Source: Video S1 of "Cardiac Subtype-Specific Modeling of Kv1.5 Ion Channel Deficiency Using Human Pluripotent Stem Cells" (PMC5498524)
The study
The authors reprogram human fetal fibroblasts into a wild-type induced pluripotent stem cell line called F1, knock out the potassium channel gene KCNA5 in it, steer the cells towards ventricular-like or atrial-like heart muscle cells, and compare the electrical behaviour of mutant and wild-type cells.

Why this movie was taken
It is part of the basic characterisation of the new F1 line, before any gene editing. It shows a primary (not replated) monolayer of wild-type F1 cells at day 9 of directed cardiac differentiation. In the protocol, cells are seeded in Matrigel-coated 24-well plates, given activin A, FGF2, BMP4 and CHIR99021 on day 0, and a WNT inhibitor from 48 to 96 h. Retinoic acid is not mentioned for this movie. Single panel, transmitted light at low magnification, with no fluorescent marker, no drug stated, and no clock or scale bar. Frame interval and playback speed are not stated.

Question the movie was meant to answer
Does the monolayer show any movement at this stage, and if so, of what kind, over how much of the field and how regularly?

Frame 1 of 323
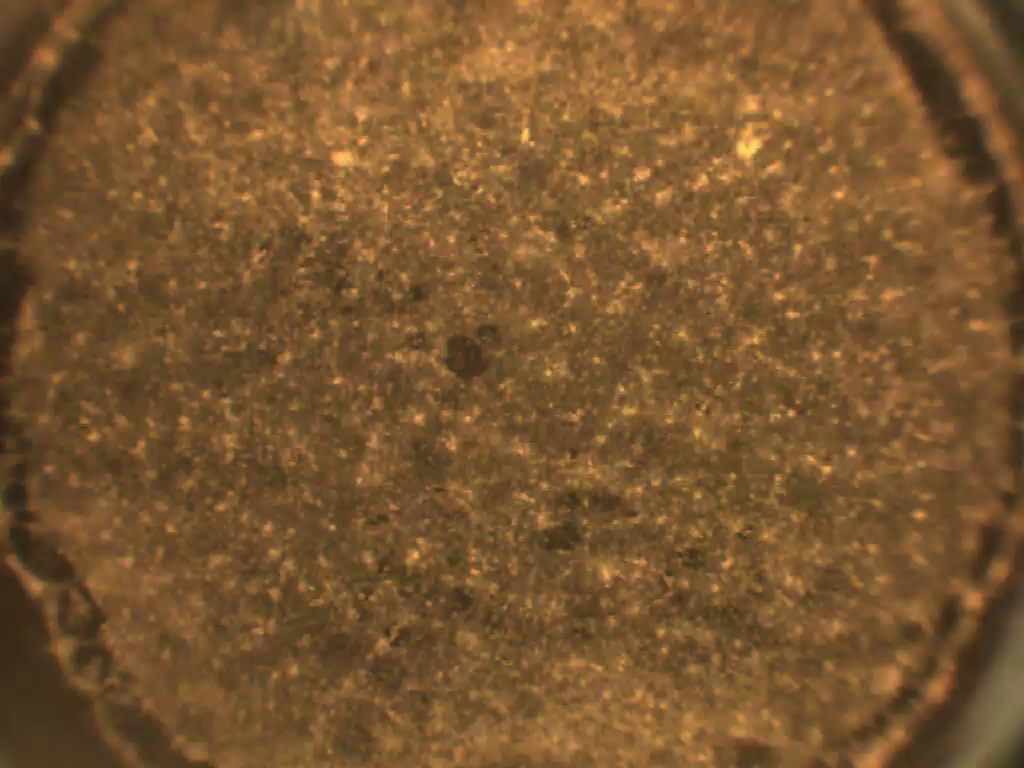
The system is a sheet of wild-type human iPSC derivatives nine days into becoming heart muscle. Activin A, BMP4 and CHIR99021 drive such cells into mesoderm, and the later WNT block turns that mesoderm toward cardiac progenitors; without retinoic acid, which is not mentioned here, the usual default is ventricular-like. In other human cultures, spontaneous beating begins at about this age. Immature cardiomyocytes depolarise by themselves through pacemaker current and calcium cycling, calcium entry triggers further release from internal stores, and troponin lets the sarcomeres shorten. Gap junctions pass the impulse from cell to cell, so a well-coupled sheet contracts as one, whereas non-muscle patches would break it into separate foci. KCNA5 is intact, so the movie tests whether the new line makes working, connected muscle.

The cells now form a dense, apparently continuous layer across nearly the whole well, with a mottled texture that probably reflects uneven thickness and packing. Near the wall, dark gaps and strands suggest the margin is thickened or partly detached, perhaps under tension. A few dark round bodies are probably cell clumps or debris. One still frame cannot reveal contraction or cell identity, so whether this sheet beats remains open.

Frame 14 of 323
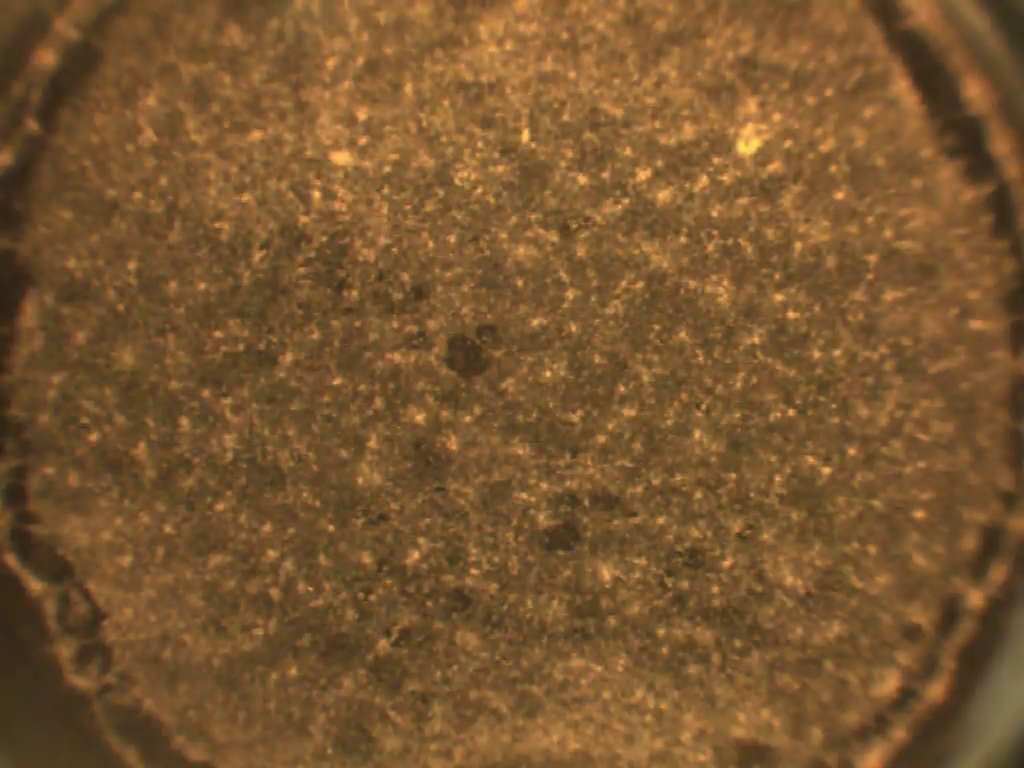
The sheet is already active, but its cells are not acting together. Narrow bands of slightly brighter and darker cells run across most of the layer, about a dozen band-widths to the well's width, and in this short interval every band moves forward by about a sixth of the distance to the next. From the side near the bright clump they travel toward the opposite margin. The dark bodies and wall strands keep their places, so nothing shortens as a whole.

The likeliest process is a travelling contraction: cells that are excited tense and thicken, which bends the light, and pass the impulse to neighbours through gap junctions while those behind recover. Transmitted light reports only this optical and mechanical trace, not voltage or calcium. Because cells along different bands are at different stages, their pulls largely cancel and the sheet looks still to the eye. The interval is too short to give a rhythm.

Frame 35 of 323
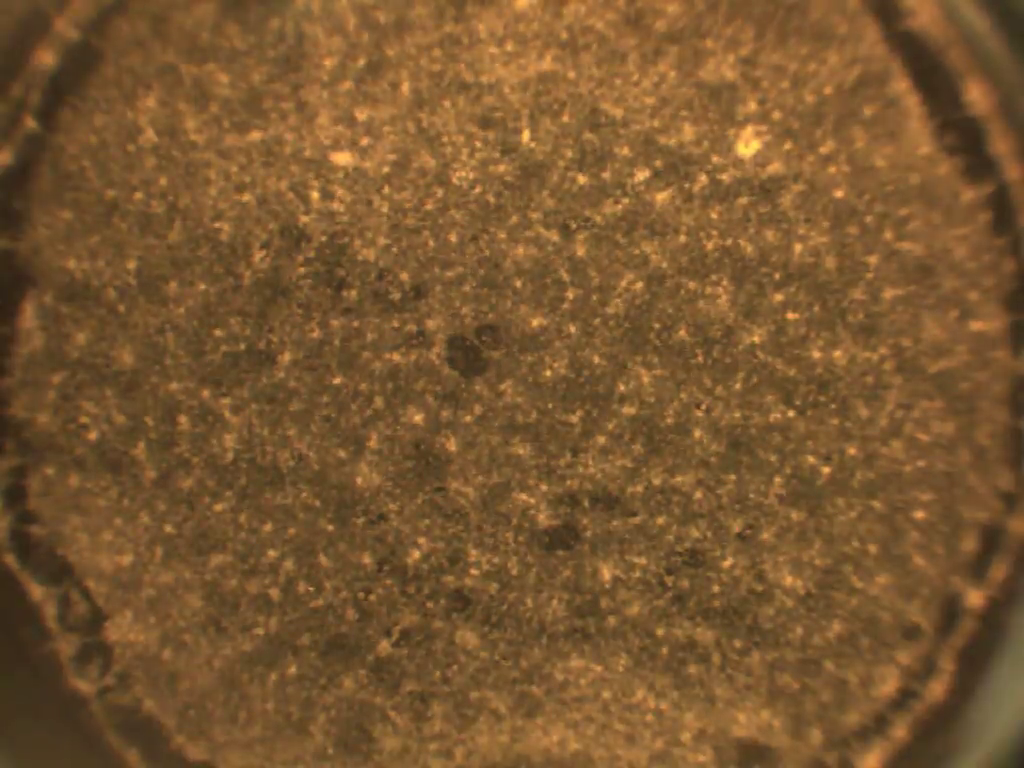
Bands of activity keep sweeping across the sheet and advance by about a third of their spacing, so the small spots that brighten and dim near the wall are cells being passed by a front. The spots change in turn rather than together because neighbours along the direction of travel are reached at different moments. Landmarks shift by less than about a thousandth of the well's width.

The order matters: each front is continuous over hundreds of cells, so they are coupled, unlike many independent foci twitching at random. In other human cardiomyocyte sheets an impulse spreads from cell to cell as a front in the same way (PMC5509676). The movement is probably small because cells grip a thin coat over rigid plastic and pull against neighbours at other stages. Ripples in the medium could also refract light, but the fine cell texture itself sways slightly as the bands pass, which favours the cells.

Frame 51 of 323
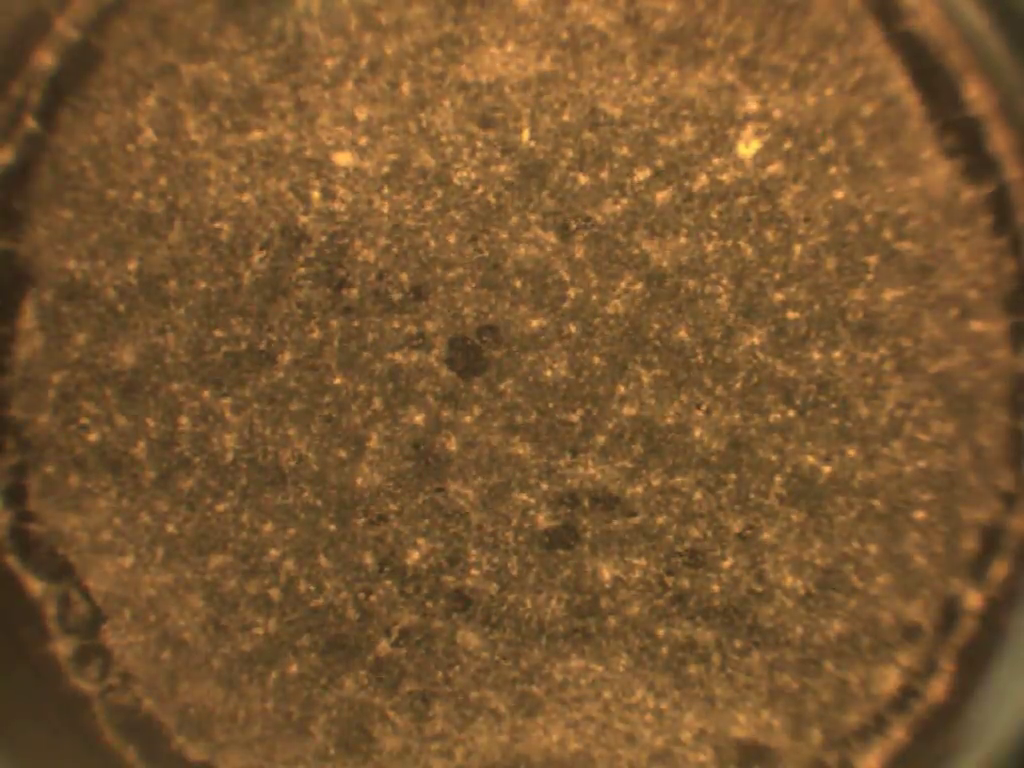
The sheet carries several contraction-like fronts at once, and they advance by nearly a third of their spacing in this interval. The patches of texture that smooth or sharpen part-way through are different parts of the layer being reached in turn. From the region near the bright clump, one long, curved set of fronts runs toward the opposite margin, while another runs the other way across the part of the sheet on the far side of the central dark pair.

This divergence places the driving region somewhere between the bright clump and the adjacent margin, or just outside the view. It could be a group of pacemaker cells that reach threshold first, or an impulse circulating around a small obstacle. In cultured rat heart-cell layers both are seen, and spontaneous re-entry is common on glass (PMC4452796). The movie cannot yet separate them, but it does show that excitation, if that is what drives the fronts, is passed on across most of the sheet.

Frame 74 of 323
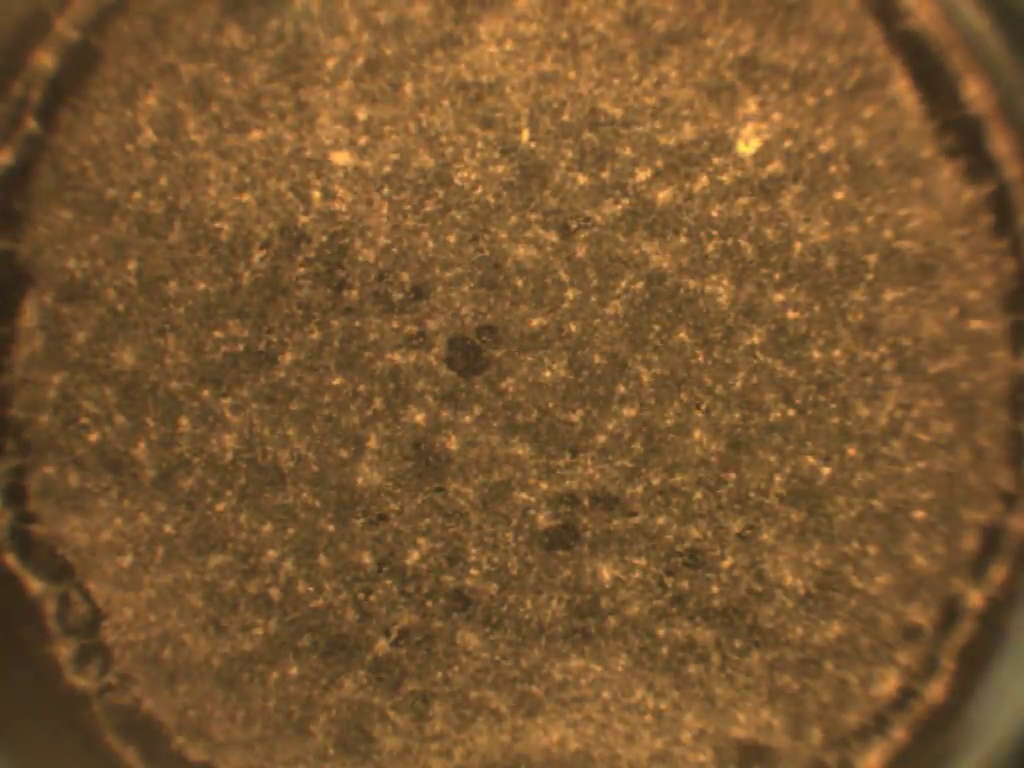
Each region of the sheet now completes its first full cycle, coming back to its starting state a little over 60 frames after the start, and the fronts move on by another third of their spacing. The changes at the bright clump and around it are one such passage, not a stray flicker: the cells there brighten, dim and begin again. There is no beat of the whole layer, because roughly ten fronts lie on it at any time.

The return is the useful evidence. A cell that has been excited must pump calcium away and recover its channels before it can fire again, so a wave can follow only after that refractory time. Here the next front arrives at a place one cycle after the last. In self-organised rings of human iPSC heart cells, several waves can likewise follow one another in the same tissue if it is large enough (PMC7031392). The rate cannot be put in seconds because the playback speed is unknown.

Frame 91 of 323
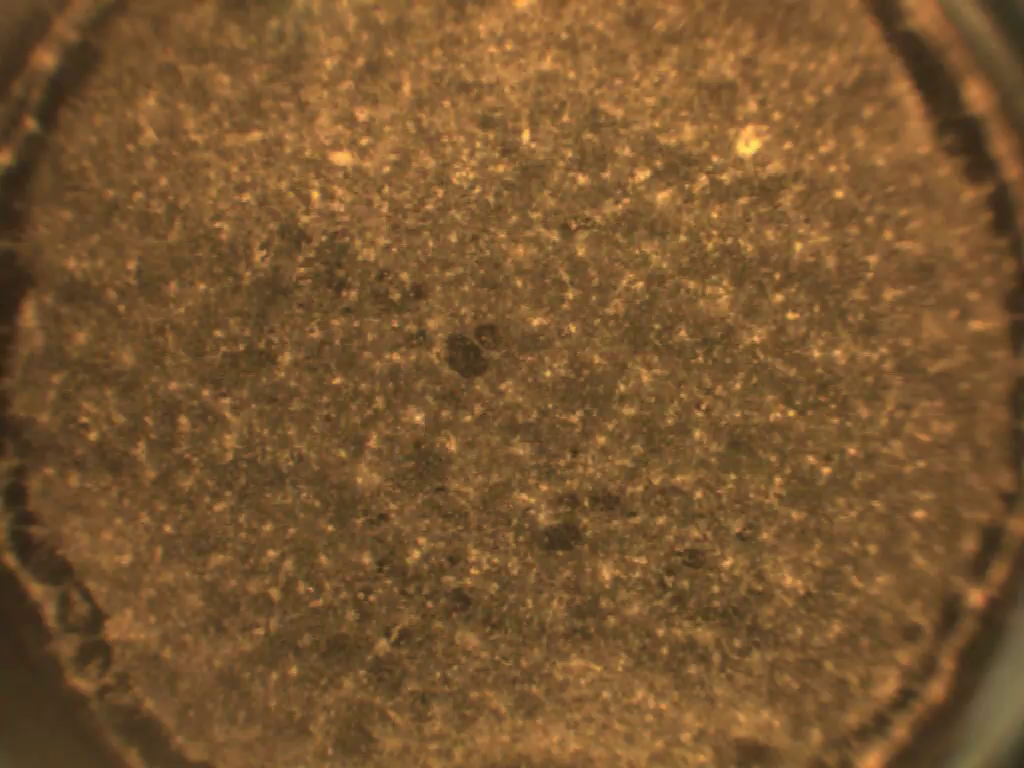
The fronts keep crossing the sheet at the same pace, advancing by just under a third of their spacing, and nothing special happens to the cells at the end. The abrupt change of texture in the last frame, including the altered outlines of the dark pair and the clump, is a refresh of the video: the fronts continue from where they were without a jump, so it is not the start of a twitch of the whole sheet.

Cells therefore remain at many stages of their cycle at once. As a front passes, local brightness typically changes by about three per cent either way, rising faster than it falls. Such asymmetry would suit muscle, where calcium release engages the cross-bridges quickly and slower calcium removal lets them go, although the few camera images in each cycle blur the shape. There is no clear rest between passages, so each cell seems to be called on again soon after it recovers.

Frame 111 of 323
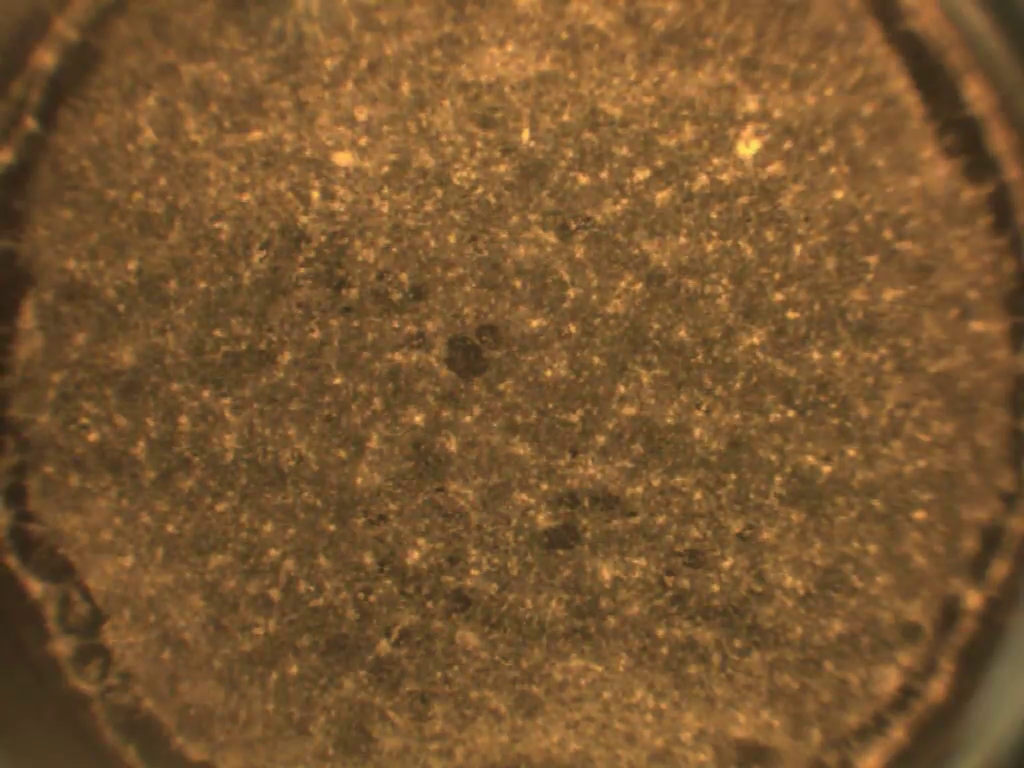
The sheet goes on conducting fronts, which advance by a third of their spacing along unchanged paths. The dark bodies, clump and margin stay in register because each moves only slightly as a front goes by, and the fine texture that sharpens or softens in place is the passage of activity through the cells.

The paths also show where conduction is organised. Long smooth fronts fill the side of the sheet beneath the bright clump, running toward the opposite margin. Between the central dark pair and the strand-bearing margin, two sets of fronts meet along a stationary V-shaped line and neither passes through the other. That is how excitable tissue behaves: each wave runs into cells that the other has just left refractory, and both stop. Ripples on the medium would cross instead, so the meeting line strengthens the case that the waves belong to the cells. Whether the fronts are carried mainly by sodium or calcium channels is not shown.

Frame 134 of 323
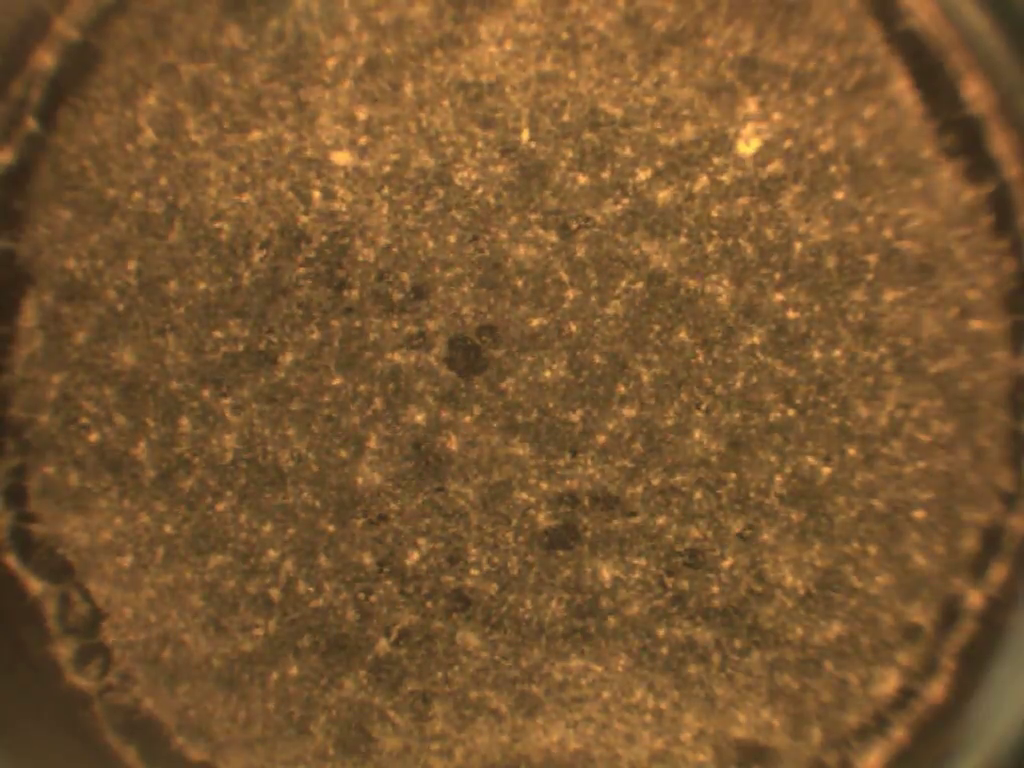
The sheet completes its second cycle near the end of this interval, again about 60 frames after the last, and the fronts advance by a third of their spacing. The faint changes at the clump, at the smaller dark body and in patches of texture are the latest fronts reaching those cells; each place changes at its own moment, so neighbours do not jump together.

Two cycles with the same spacing mean the source is steady. A fixed pacemaker group would do this, since its slow depolarisation sets a constant interval. So would a circulating wave, because the front meets the same recovering path at the same delay each turn; in rat heart-cell layers one such circuit kept a highly stable period (PMC4452796). Regularity alone does not decide between them. It does argue against random twitching of scattered cells, and the continuity of the fronts indicates that the differentiated cells are coupled over most of the well.

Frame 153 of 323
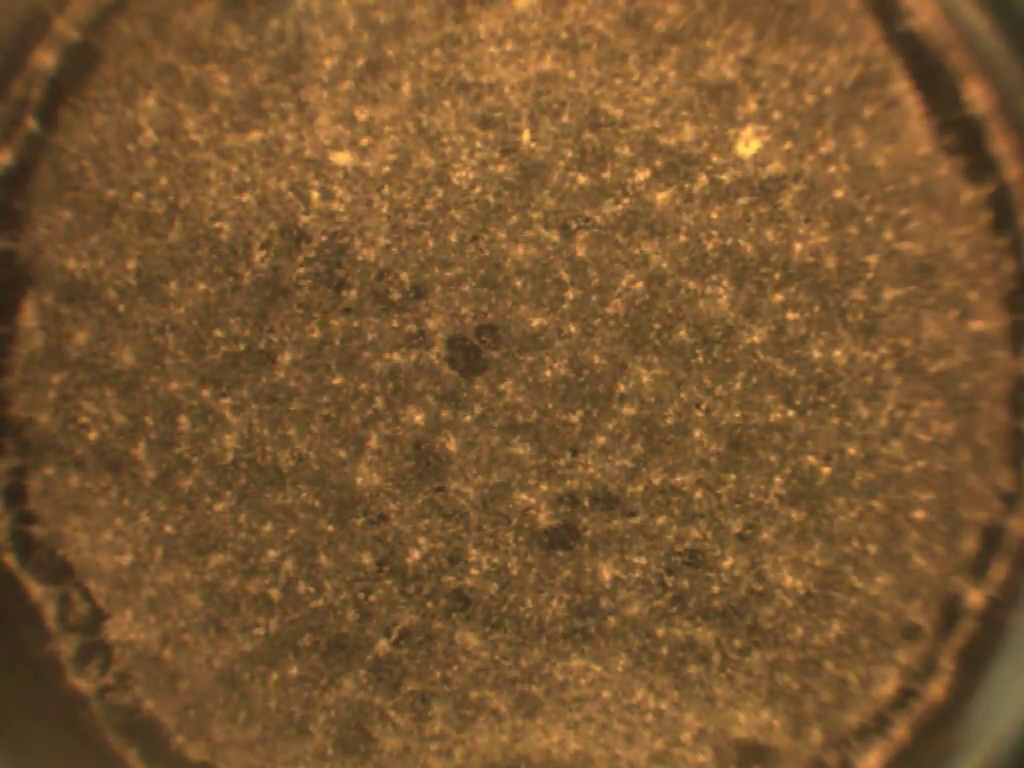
The sheet keeps conducting, and its fronts advance by another third of their spacing. One image is held for about ten frames within this interval, which looks like a pause, but the fronts then reappear where steady travel would have taken them, so the cells did not stop.

Near the likely source, between the bright clump and the central dark pair, some fronts have free ends, and activity seems to turn once per cycle around a few small points. These broken ends stay in nearly the same places. They suggest re-entry: a front curls round its own end into cells that have just recovered, and so feeds itself without a pacemaker. Stable rotors of this kind have been induced in sheets of human stem-cell-derived atrial-like cells (PMC5509676). The reading is tentative, because cells that darken rather than brighten when they tense could mimic a broken front. The outer margin moves little because the fronts tug it only briefly and in turn.

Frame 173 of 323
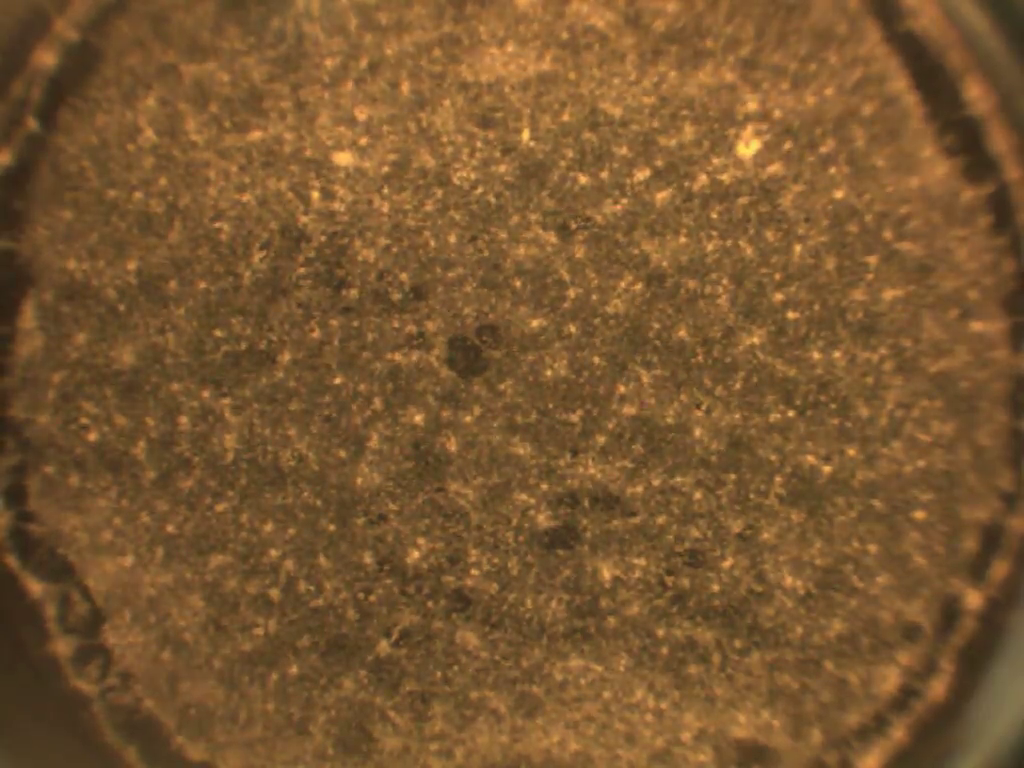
The fronts continue without a break, advancing by nearly a third of their spacing, so the sheet is cycling rather than resting. The bright clump and the cells around it change part-way through because a front reaches them, and they hold the new look only as long as it takes the next part of the wave to arrive; a third of a cycle is too short to see them come back.

The fronts are closely spaced for heart muscle. If the well is about 16 mm across, as is usual in a 24-well plate, successive fronts are a little over 1 mm apart. A cell that needs at least a fifth of a second to fire and recover would then pass activity on at well under 1 cm per second, whatever the playback speed. Older human atrial-like sheets conduct at about 5 cm per second (PMC5509676). Slow conduction would fit very young cells with few available sodium channels and sparse gap junctions, but neither is measured here.

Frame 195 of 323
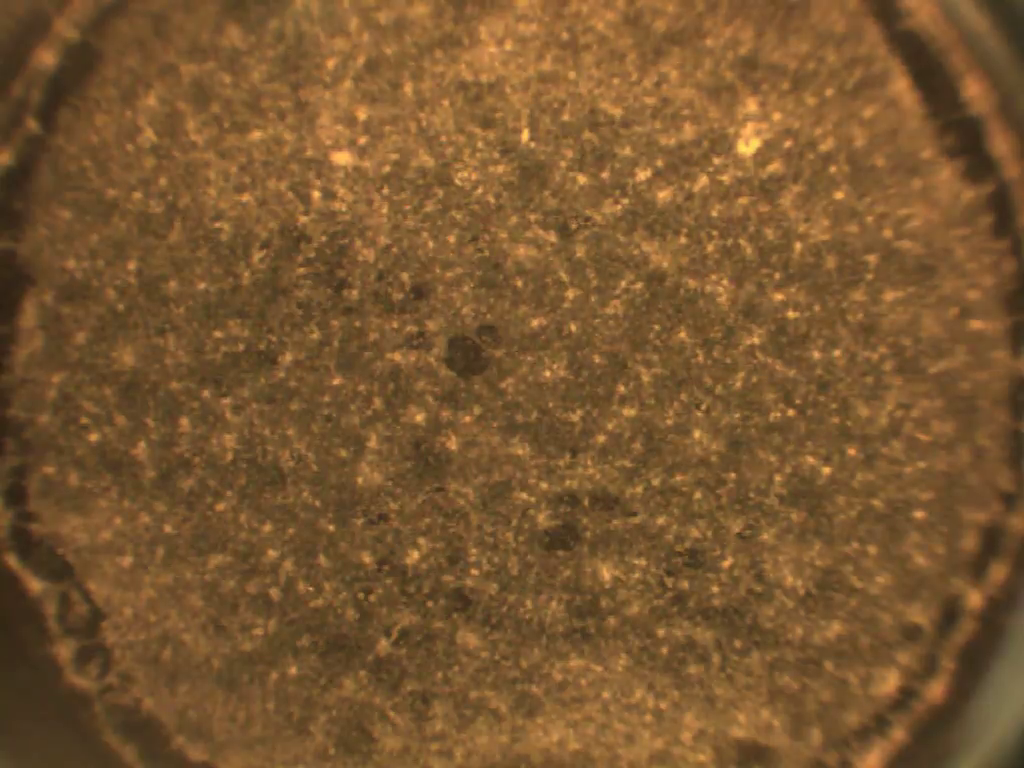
The sheet completes a third cycle at the end of this interval, and the fronts move on by a third of their spacing. The abrupt mid-interval change at the clump and in the cell texture is mostly a refresh of the video; beneath it the fronts advance at their usual pace and along the same paths.

The cells are thus being driven again and again with no visible loss. Each return needs the calcium released in the last contraction to be taken back into stores or pushed out of the cell, and channels to recover from inactivation. That every region keeps up with the drive, without dropping alternate waves, means its recovery time is shorter than the interval between fronts. In rings of human iPSC heart cells, re-entrant waves likewise ran robustly, at up to 4 per second (PMC7070090). The absolute rate here stays unknown, as the frames carry no clock.

